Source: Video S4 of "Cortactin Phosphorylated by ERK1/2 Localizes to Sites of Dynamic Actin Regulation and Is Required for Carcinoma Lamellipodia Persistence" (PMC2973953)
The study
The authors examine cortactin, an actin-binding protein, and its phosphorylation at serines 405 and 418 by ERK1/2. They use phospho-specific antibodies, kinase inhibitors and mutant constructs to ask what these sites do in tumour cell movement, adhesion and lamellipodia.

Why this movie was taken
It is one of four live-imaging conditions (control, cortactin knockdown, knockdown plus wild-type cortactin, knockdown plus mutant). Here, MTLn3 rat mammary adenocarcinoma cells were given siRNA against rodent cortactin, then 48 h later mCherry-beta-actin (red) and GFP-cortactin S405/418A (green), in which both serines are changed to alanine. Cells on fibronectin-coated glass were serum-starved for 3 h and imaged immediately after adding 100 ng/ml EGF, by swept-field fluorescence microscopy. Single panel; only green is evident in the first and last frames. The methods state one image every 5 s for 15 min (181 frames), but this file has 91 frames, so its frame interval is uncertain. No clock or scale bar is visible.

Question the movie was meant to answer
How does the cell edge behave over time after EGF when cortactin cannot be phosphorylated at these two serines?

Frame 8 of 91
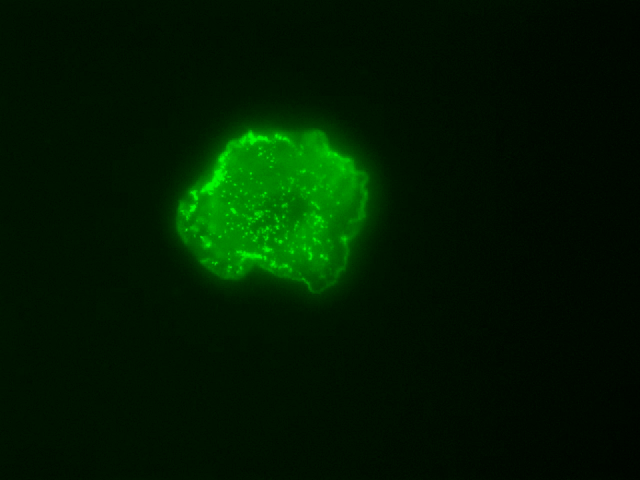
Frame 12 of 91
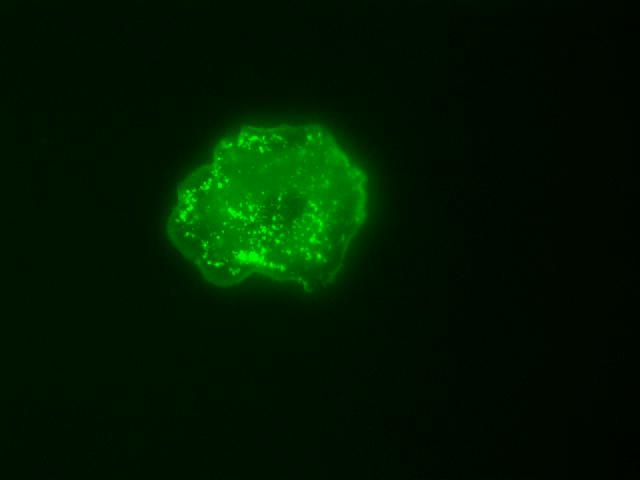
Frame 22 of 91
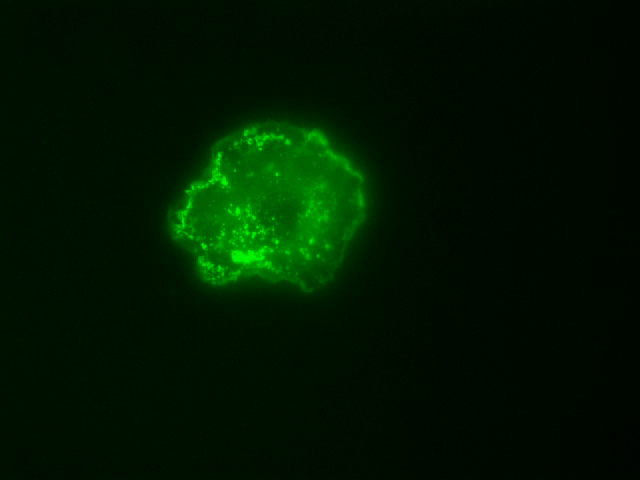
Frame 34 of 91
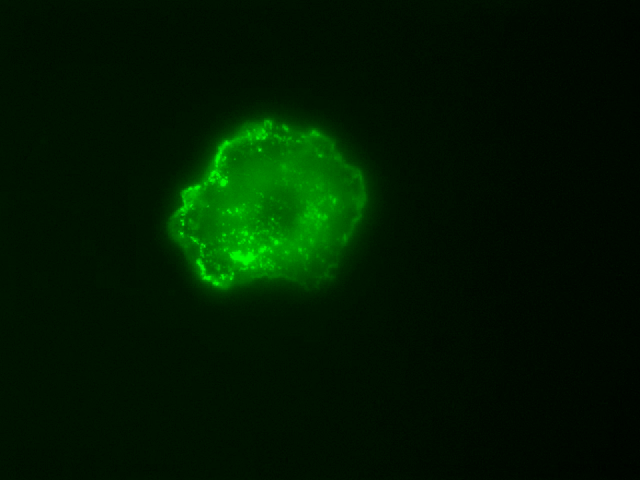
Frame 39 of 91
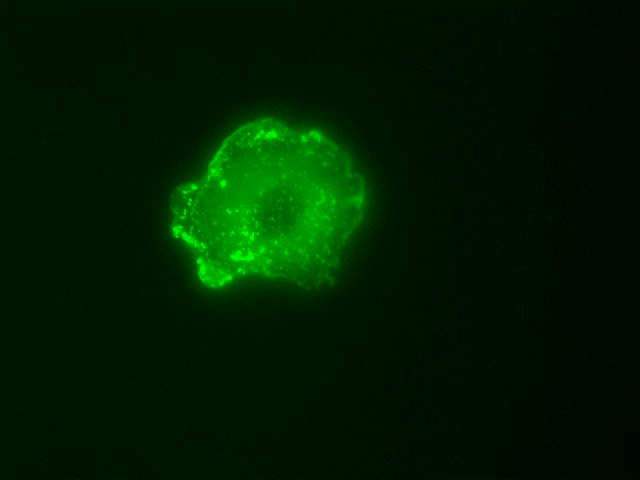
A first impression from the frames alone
Overrun cortical band becomes a long-lived interior cortactin bar. Seen: the dense mutant-cortactin band lining the lower notch stays in place as membrane advances past it (frames 8-12). It condenses into the densest interior cluster (about frames 13-26), then thins to a bar that is still in place at frame 91. Edge sheets meanwhile turn over several times. Known: cortactin in branched actin usually exchanges fast, whereas adhesion-linked or invadopodial actin can last longer. Inference: a patch of cortex may have been converted into a ventral actin structure when the edge moved on, a possible route from edge to invadopodium precursor or adhesion patch. Lasting signal at one place does not show that the same molecules stay.

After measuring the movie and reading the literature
Overrun cell edge leaves a lasting cortactin bar
In one cancer cell carrying non-phosphorylatable cortactin, cortactin lining one notch stays put when the edge moves out after EGF, grows into a bright patch, and is still there as a thin bar when the film ends.

What cannot be tested comes first: these files have no z-stack, second marker or FRAP, so the bar's height in the cell, identity and turnover are unknown. The claim rests on one bar, at one notch, in the only mutant cell filmed.

Within that limit the observation holds. Before and just after EGF, GFP-cortactin S405/418A lines a notch on the cell's lower side. From frame 8 a fainter new rim moves outward while the bright line stays. Its height then varies by about 3 px to frame 91, and the old rim overlaps the later bar best when unshifted, though the overlap is partial (76 of 212 px). It is the largest persistent interior object in each window tested (129 px against 35 px, frames 13-40).

One word needs changing. The band does not merely condense: its area grows from 121 to 329 px between frames 7 and 14, so signal is added after the edge has left. It shrinks to 144 px by frame 91. Other puncta and image sharpness rise and fall too, so focus or a cell-wide response contributes, and per-frame display scaling is likely.

Several measurements cut against a special status. At the longest lag the bar's pattern is no more stable than that of ordinary interior puncta (0.27 against 0.29 and 0.31), and three other objects match its bright-frame fraction. It stands out by size, shape and edge origin, not by lifetime alone.

Leaving-behind is not peculiar to the mutant. In the control actin cell, a band of actin clusters stays behind the new lamellipodium in frames 5-18 and is gone by about frame 25-30. The main wild-type cell has clusters inside its edge that vanish by about frame 40. Yet wild-type cells also hold persistent interior objects over frames 41-91 (7 and 2, up to 71 px). One site in one cell cannot separate the mutation from the geometry of a notch whose edge does not fully return.

The interpretation is therefore partly supported: edge origin is seen; ventral actin, adhesion and slow turnover are inferred, and invadopodium precursor has no specific support. Later addition of vesicles remains open because puncta were not tracked individually.

The paper does not describe the bar in the passages read; its Figure 7B mutant actin kymogram shows uncommented bright streaks just inside the old edge. The nearest known case is focal adhesions, born in lamellipodia and left to mature behind the edge. Ventral rosettes and clathrin plaques differ in origin or duration. I rate this a new example of a known kind. TIRF of several wild-type and mutant cells with paxillin and an endosome marker, plus FRAP, would decide.

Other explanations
1. Vesicle/endosome cluster, wholly or by later addition (25%): many interior puncta are equally persistent, and the bar swells at frames 8-14 among puncta. Against as sole origin: it begins as continuous rim and stays a bar. Individual puncta were not tracked, so the first reader's refuting test was not fully run.
2. Dorsal ruffle or folded rim (10%): the notch rim is thick at frames 3-6 and there is no z data. Against: fixed position to frame 91 while edge sheets turn over.
3. Adhesion or clathrin plaque without derivation from the rim (7%): long-lived plaques contain cortactin. Against: the rim occupies the place first. A classic radial focal adhesion is unlikely because the bar lies parallel to the edge.
4. Focus/display artefact as sole cause (3%): contrast is affected, but not place, shape or size rank.
Separate question, effect of S405/418A: cannot tell. Persistent interior objects >=10 px over frames 13-91: 15 in the mutant cell, 0 in the main wild-type cell, 1 (26 px) in the cut wild-type cell. Against a mutant effect: over frames 41-91 the wild-type cells do have 7 and 2 such objects, up to 46 and 71 px, against 17 up to 97 px, and the main wild-type cell changes shape and focus.

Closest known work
Nearest: PMC3206032 (opened): focal adhesions form in lamellipodia, mature in the lamella and last ~42 min, so edge-born structures are known to be left behind; ventral F-actin waves arise away from the edge and last ~7 min. What is left as new is only the example: a continuous cortactin rim, parallel to the edge, seeding a fixed growing patch.
PMC2973953 (opened): source; Fig 7B shows unremarked bright actin inside the old edge.
PMC4370635 (opened): ventral cortactin rosettes induced by EGF or ARF6, gone in minutes, may merge with the edge; opposite direction.
PMC5511353 (opened): clathrin plaques contain cortactin, N-WASP and integrin beta5; EGF did not affect them; no edge origin.
PMC3430618 (opened): cortactin at peripheral focal adhesions, transient; tyrosine, not serine, sites.
PMC4806363 (opened): invadopodium precursors start with cortactin; no rim conversion in passages read.
PMC3423073 (opened): podosomes in the microglial lamella; no left-behind rim in passages read.

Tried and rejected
Drift as cause: rejected, bar and interior shifts agree early. Display or brightness change as sole cause: rejected; normalised and high-pass values used. Bar as a typical punctum: rejected for size, not for persistence. Raw threshold mask put the edge about 20 px outside the true rim because of halo, so edge motion was read from the rim in the kymograph. Whole-rim fate count is coarse: fixed pixels, halo-biased mask, early interior puncta included; context only. Mutant-specific persistence: not accepted, 1 mutant against 2 wild-type cells, one cut by the frame. Not done: tracking each punctum into the bar.

